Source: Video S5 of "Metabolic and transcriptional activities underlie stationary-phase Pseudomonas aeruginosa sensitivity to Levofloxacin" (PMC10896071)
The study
The authors compare how non-growing, stationary-phase cultures of Pseudomonas aeruginosa and Escherichia coli respond to the fluoroquinolone antibiotic Levofloxacin, using time-lapse microscopy and survival and metabolic assays.

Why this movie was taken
It shows E. coli MG1655, the comparison species. Cells were grown overnight in glucose minimal medium (Gutnick-glucose), diluted in PBS and seeded on an agarose pad made with cell-free spent medium, 5 µg/mL Levofloxacin and propidium iodide, and kept at 37°C. Imaging began about 30 min after seeding in the P. aeruginosa experiments; this is not stated separately for E. coli. The view appears to be phase contrast (grey, cells dark) merged with propidium iodide (red), which enters cells that have lost membrane integrity and is used as a marker of non-viability. Two biological replicates appear to be shown one after the other, labelled Replicate 1 (scale bar 20 µm) and Replicate 2 (scale bar 10 µm). The printed clock reads 00:00 in the first frame and 24:00 in the last, apparently hours:minutes and probably restarting for Replicate 2.

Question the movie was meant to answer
Do cell shape, integrity and propidium iodide staining change during 24 h of Levofloxacin exposure, and if so when and in which cells?

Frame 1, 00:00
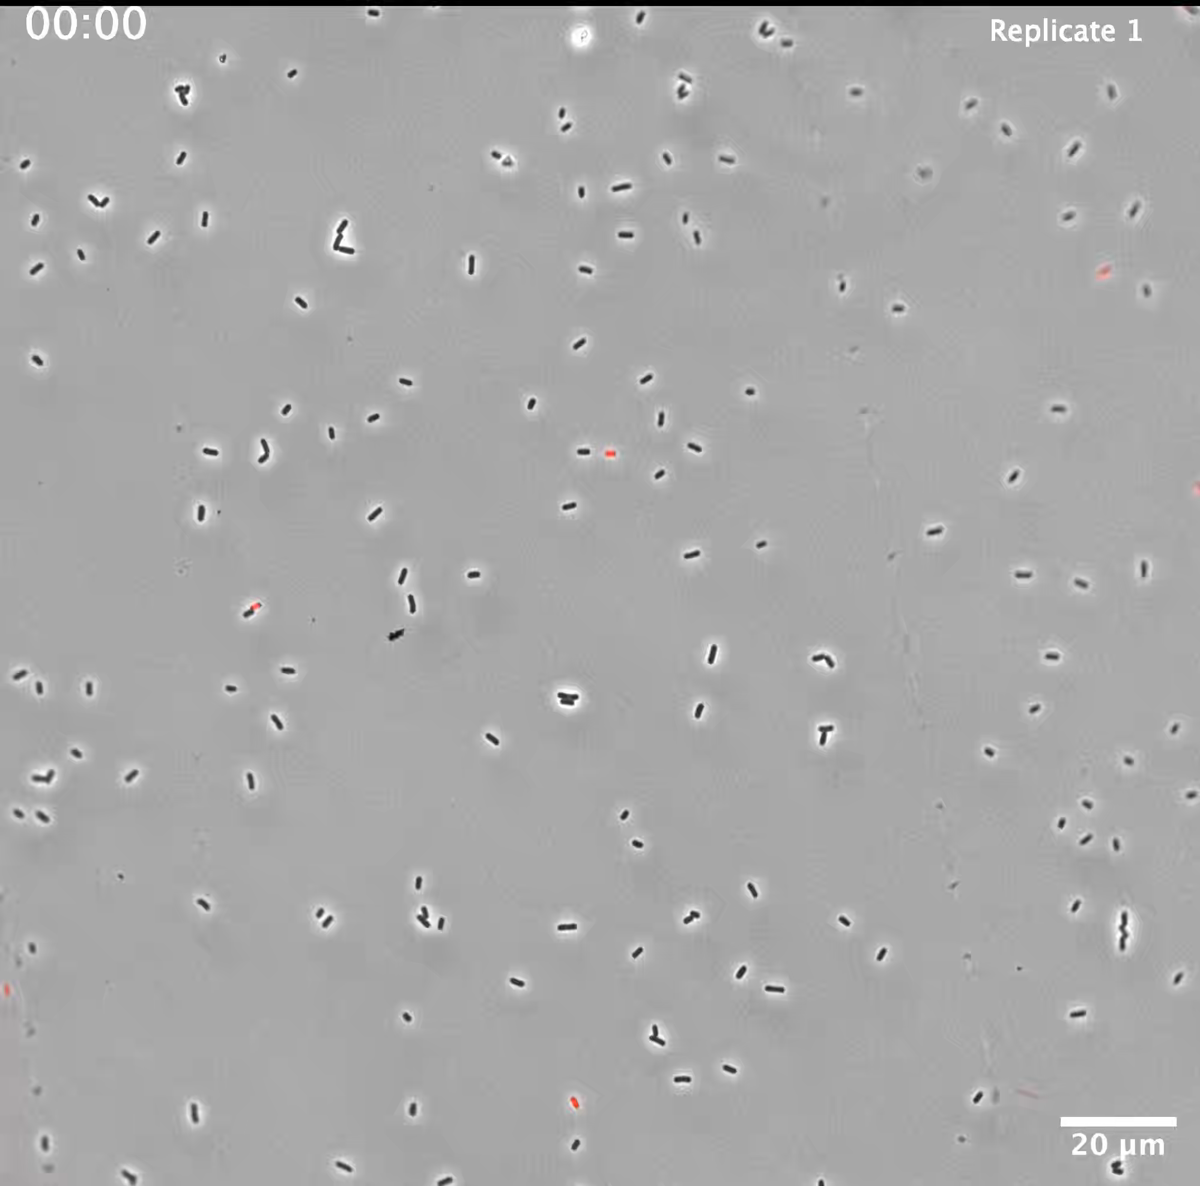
These E. coli are starved, non-growing cells: their overnight culture has used up its glucose medium, and the spent-medium pad should offer little to restart growth. Each cell is a short rod of about 2-3 µm, typical of stationary phase, when cells commonly make their last divisions without regaining length. A dense cytoplasm sits inside an inner membrane, a peptidoglycan wall and an outer membrane.

Levofloxacin enters and traps DNA gyrase and topoisomerase IV on cut DNA. In growing cells, replication and repair turn these complexes into lethal breaks, and the SOS response often blocks division and produces filaments. The experiment asks whether resting cells, with little replication, also lose their shape or integrity. Propidium iodide tests the envelope: it binds nucleic acids only where membranes have failed.

At the start, nearly all cells are intact, being uniformly dark, smooth-edged and free of propidium iodide, though this does not prove they can still regrow. Some lie end to end or in a V, probably sisters that divided without separating. None is obviously filamentous or swollen. Only a handful of cells take up the dye, including one touching an unstained neighbour. These were probably damaged in culture or during mounting, although early drug exposure before imaging cannot be excluded.

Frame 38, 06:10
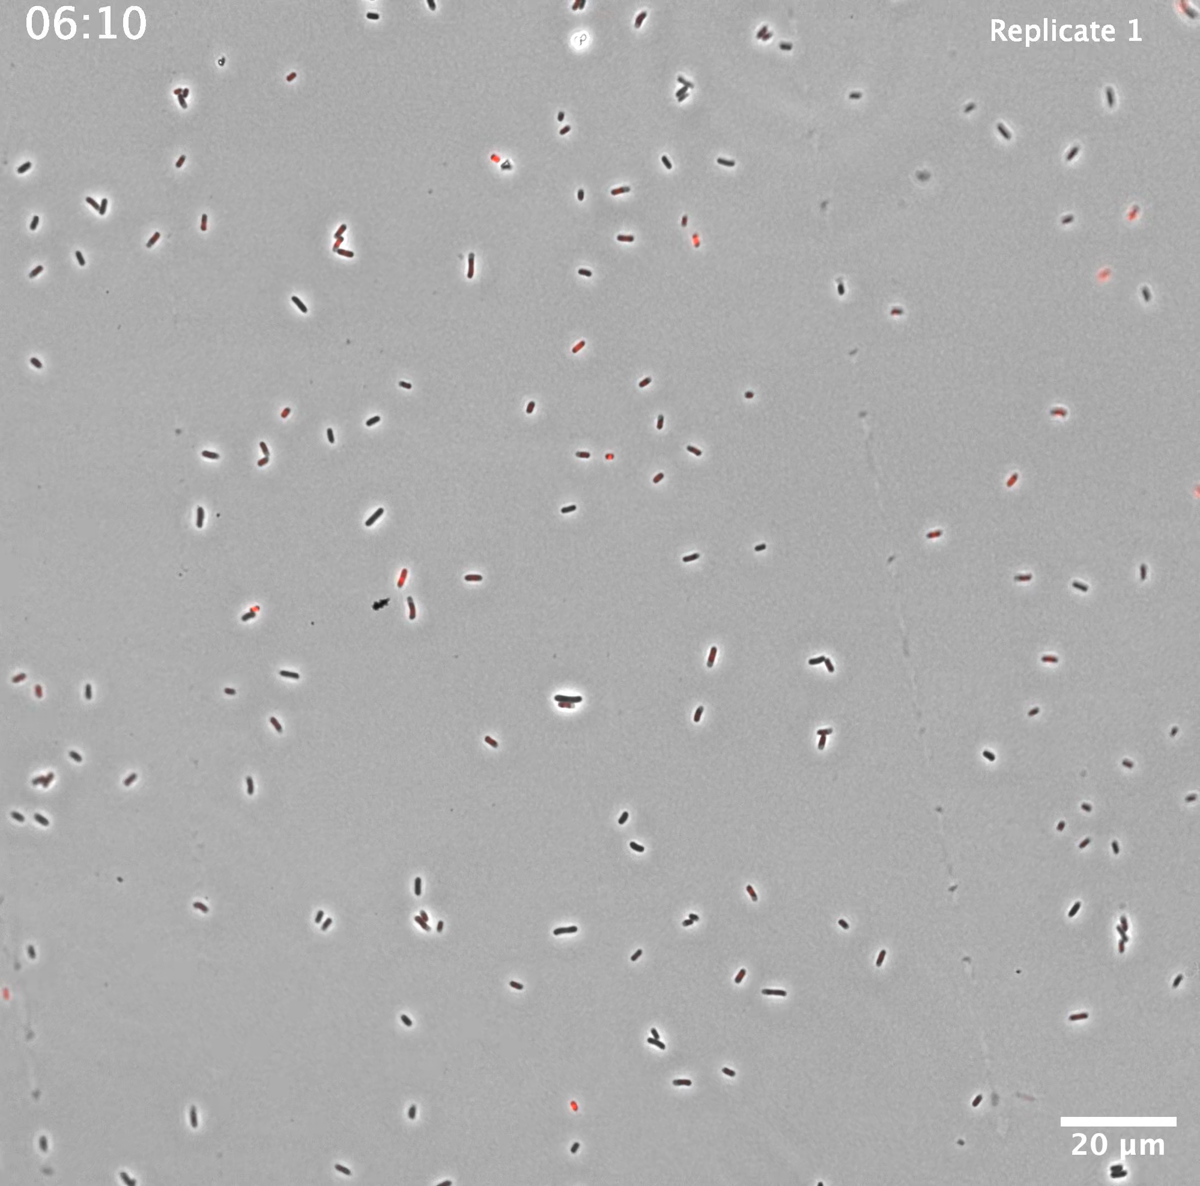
These E. coli are not fully at rest. Over the first hours about two thirds of measurable rods lengthen by more than a tenth, those that later stain as well as those that do not, though none becomes a long filament. Leftover nutrients may allow this, perhaps with division blocked.

Growth then ends abruptly in many. In about a dozen rods the dark cytoplasm draws back from one pole within a frame or two, leaving a pale cap inside an unchanged outline, and propidium iodide follows half an hour to several hours later. This resembles the plasmolysis seen in growing E. coli on ciprofloxacin, where membrane damage lets solutes out and turgor falls (PMC8055701). The inner membrane probably starts to leak small solutes before it admits the dye.

Failures are scattered, with no synchronized collapse. A few cells stain strongly within 1-3 h, and by 6 h roughly half hold some dye, mostly faint. One rod is dye-free at 4:30 and bright by 6 h. None visibly bursts, and an unstained cell touching an early stained one still excludes dye. Without a drug-free control, Levofloxacin is the probable rather than proven cause.

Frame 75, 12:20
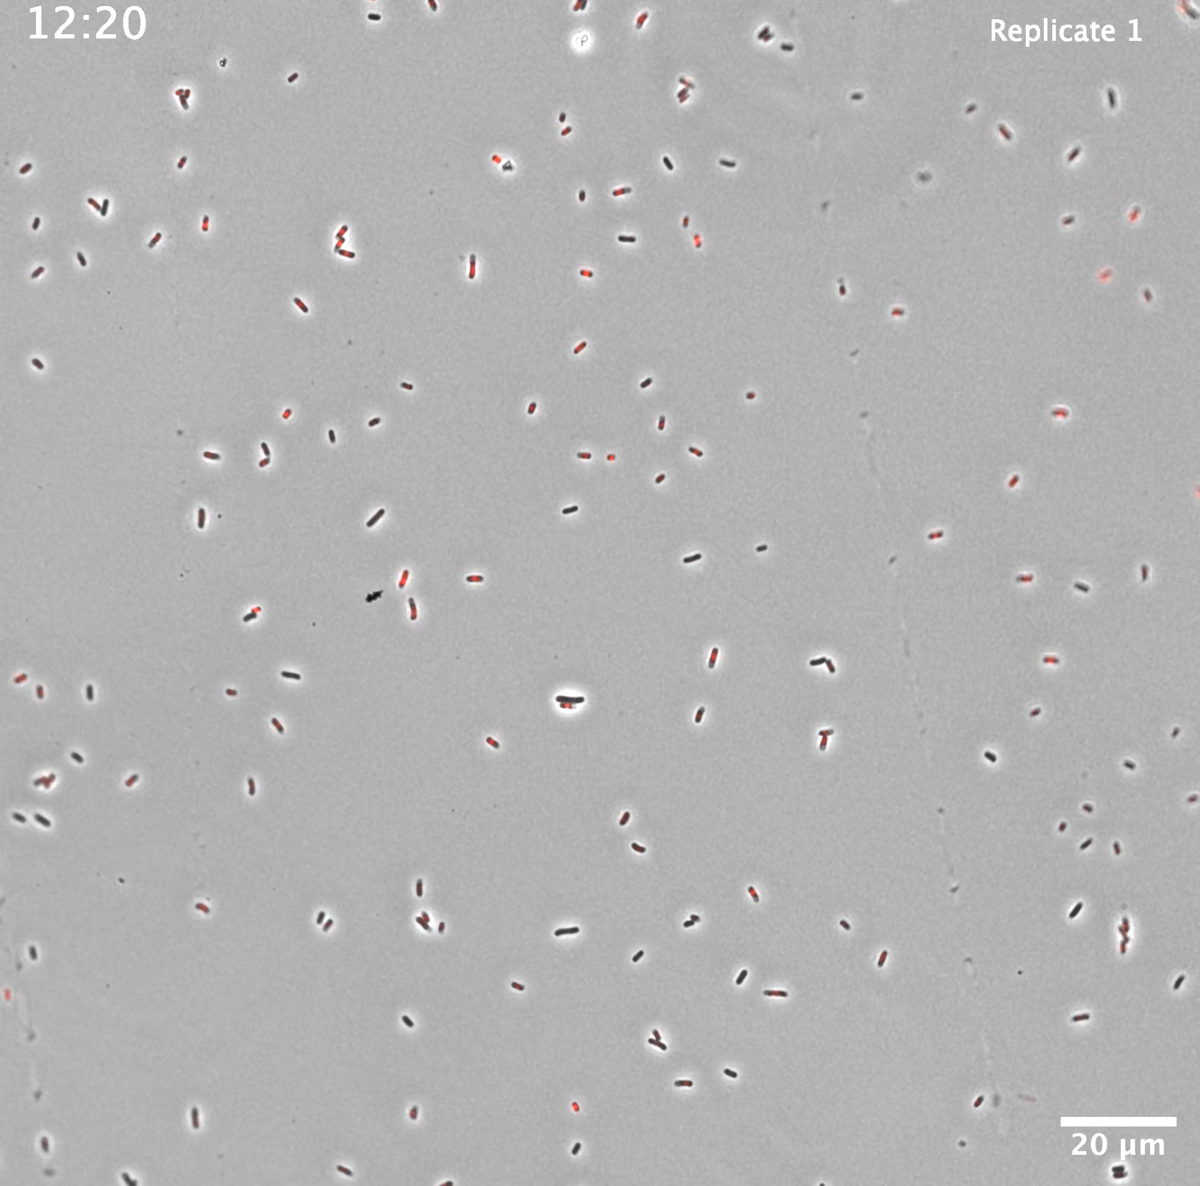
E. coli keep losing their membrane barrier one by one, and the polar collapse continues to come first. A rod that had lengthened for about 9 h suddenly loses dark cytoplasm from one pole near 9:10, then admits propidium iodide about 1.5 h later. About fourteen rods that were dye-free at 6 h now stain. One goes from faint to bright between 8 and 9 h, so entry can be abrupt, whereas many faint rods brighten gradually. In many, dye sits in one or two central patches and spares the poles, probably marking compact nucleoids.

A few stained rods lose their signal. One was clearly stained at 5 h and dye-free by 10 h; its retracted pole has filled again and it is slightly longer than at 6 h, which favours membrane resealing. Bleaching is unlikely, because total dye in the field keeps rising. Faint uptake need not be a first step toward death.

Some unstained rods lengthen until 6-9 h, but little further growth follows, and none bursts. Many cells remain dye-free, including some of the longest, so length alone does not decide fate. Variation in DNA damage or residual metabolism may set each cell's timing.

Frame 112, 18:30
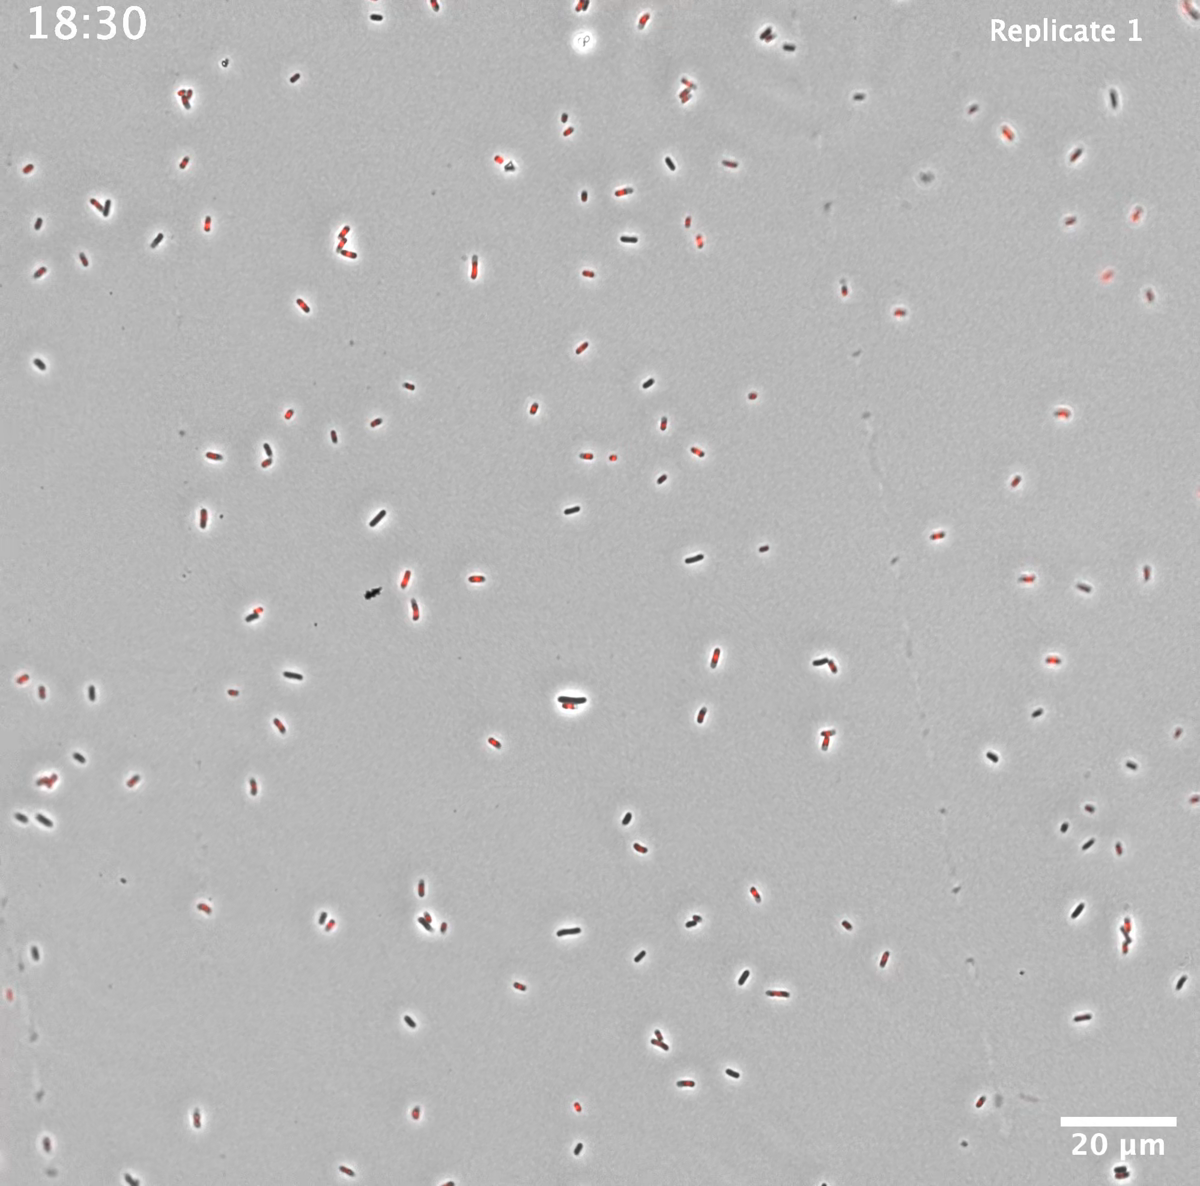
The spread of membrane failure has almost stopped in these E. coli, and faint dye is now lost more often than gained. Only about three rods clearly gain propidium iodide in these six hours, whereas about eight weakly or moderately stained rods lose it. One of the new cells abruptly lost some of its dark length near 12 h and shows dye by about 15 h, so cytoplasmic withdrawal still precedes dye entry. Rods that stain strongly mostly stay stained, and some weaker ones brighten, so most barrier loss appears lasting.

The rods that clear do so between about 12 and 15 h and then stay dye-free while nearby cells keep or gain signal. Field-wide bleaching therefore explains this poorly; the exact moment is uncertain because the movie's compression renews weak signal only every few hours. The clearest example remains a dense, dark rod, so it has not emptied; its membrane may have resealed and lost the dye, although DNA breakdown is still possible. Exclusion does not prove recovery.

No swelling, lysis or marked new lengthening appears, and many cells, including several of the longest, still exclude dye. Depleted energy and little replication may be limiting the damage, but whether these cells can still divide would need regrowth without drug.

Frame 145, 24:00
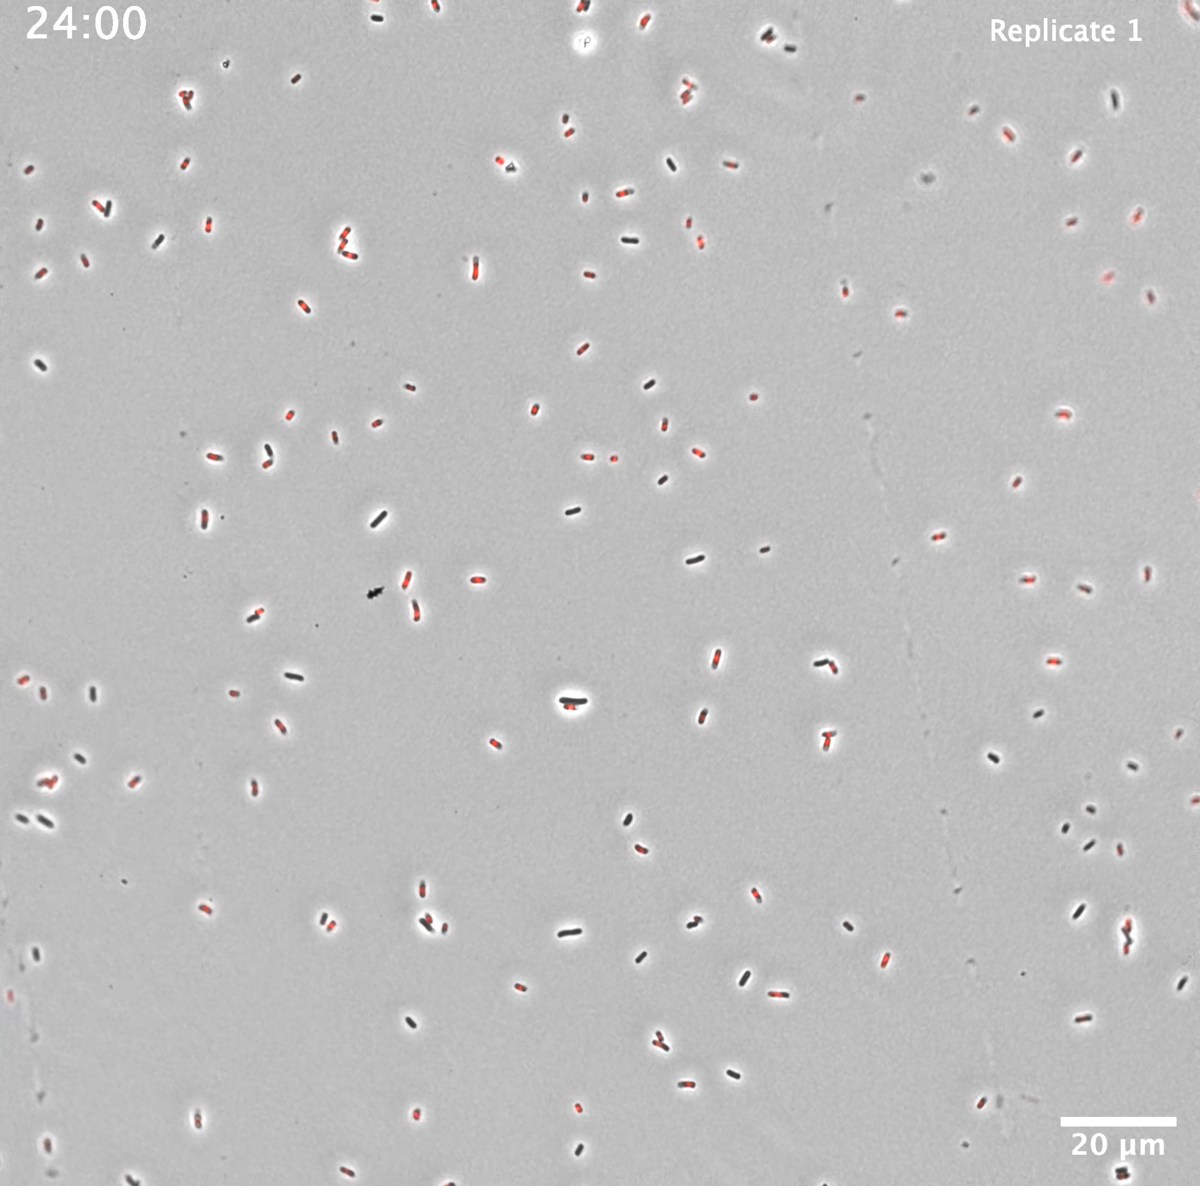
The population has nearly settled, with only a few E. coli still changing membrane state late in exposure. One short rod that excluded propidium iodide at 18:30 becomes stained within the next hour, and a few others, including a member of a close pair, gain only faint signal, so late membrane failure still occurs in single cells. One or two faintly stained rods go the opposite way and become almost dye-free while remaining dark. This again fits resealing, though DNA loss is possible.

Over the whole day, about nine in ten of the rods that clearly stained keep dye, and all keep a rod-shaped outline. In many, the dark cytoplasm still stops short of one pole, so the inner compartment has shrunk inside a cell wall that holds. Walls probably persist because starved cells make little new wall and have little active autolysis. No cell visibly bursts or swells.

The long rod lying against a stained neighbour still excludes dye at 24 h, as do many isolated cells. Levofloxacin has therefore not breached every envelope, perhaps because low replication and energy use limit DNA damage. Intact membranes could still enclose irreparably broken chromosomes, so these cells are not proven survivors.

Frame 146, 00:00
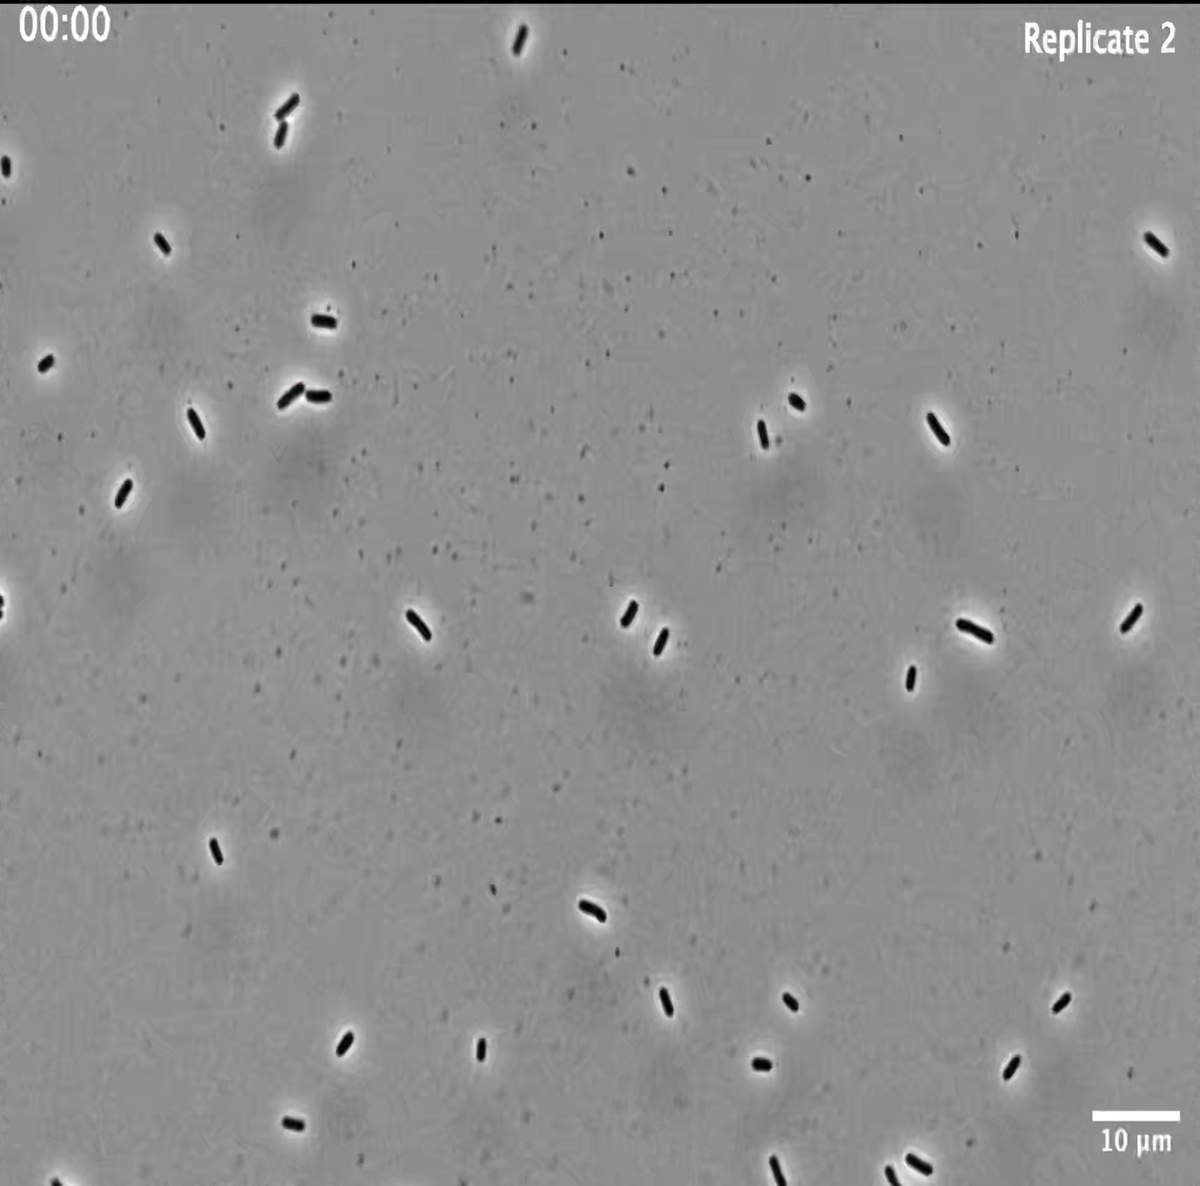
This is a separate culture starting its own Levofloxacin exposure, so the dye-free rods are not Replicate 1 cells that recovered. These E. coli again begin with intact envelopes: each of the roughly 30 cells is dense and smooth-edged, and none visibly contains propidium iodide. Replicate 1 had a few stained cells at its start. Their absence here could reflect fewer damaged cells, the small sample or different display settings.

The rods are mostly about 2-4 µm long, with one or two slightly longer, and none is filamentous or swollen. That fits a starved population of mixed ages. Two pairs touch at their poles, probably as unseparated sisters, so they can show whether close relatives fail together. Most other cells are well isolated, which would make contact-dependent killing an unlikely cause if they stain later. An intact envelope does not exclude gyrase already trapped on DNA, because propidium iodide cannot report that damage.

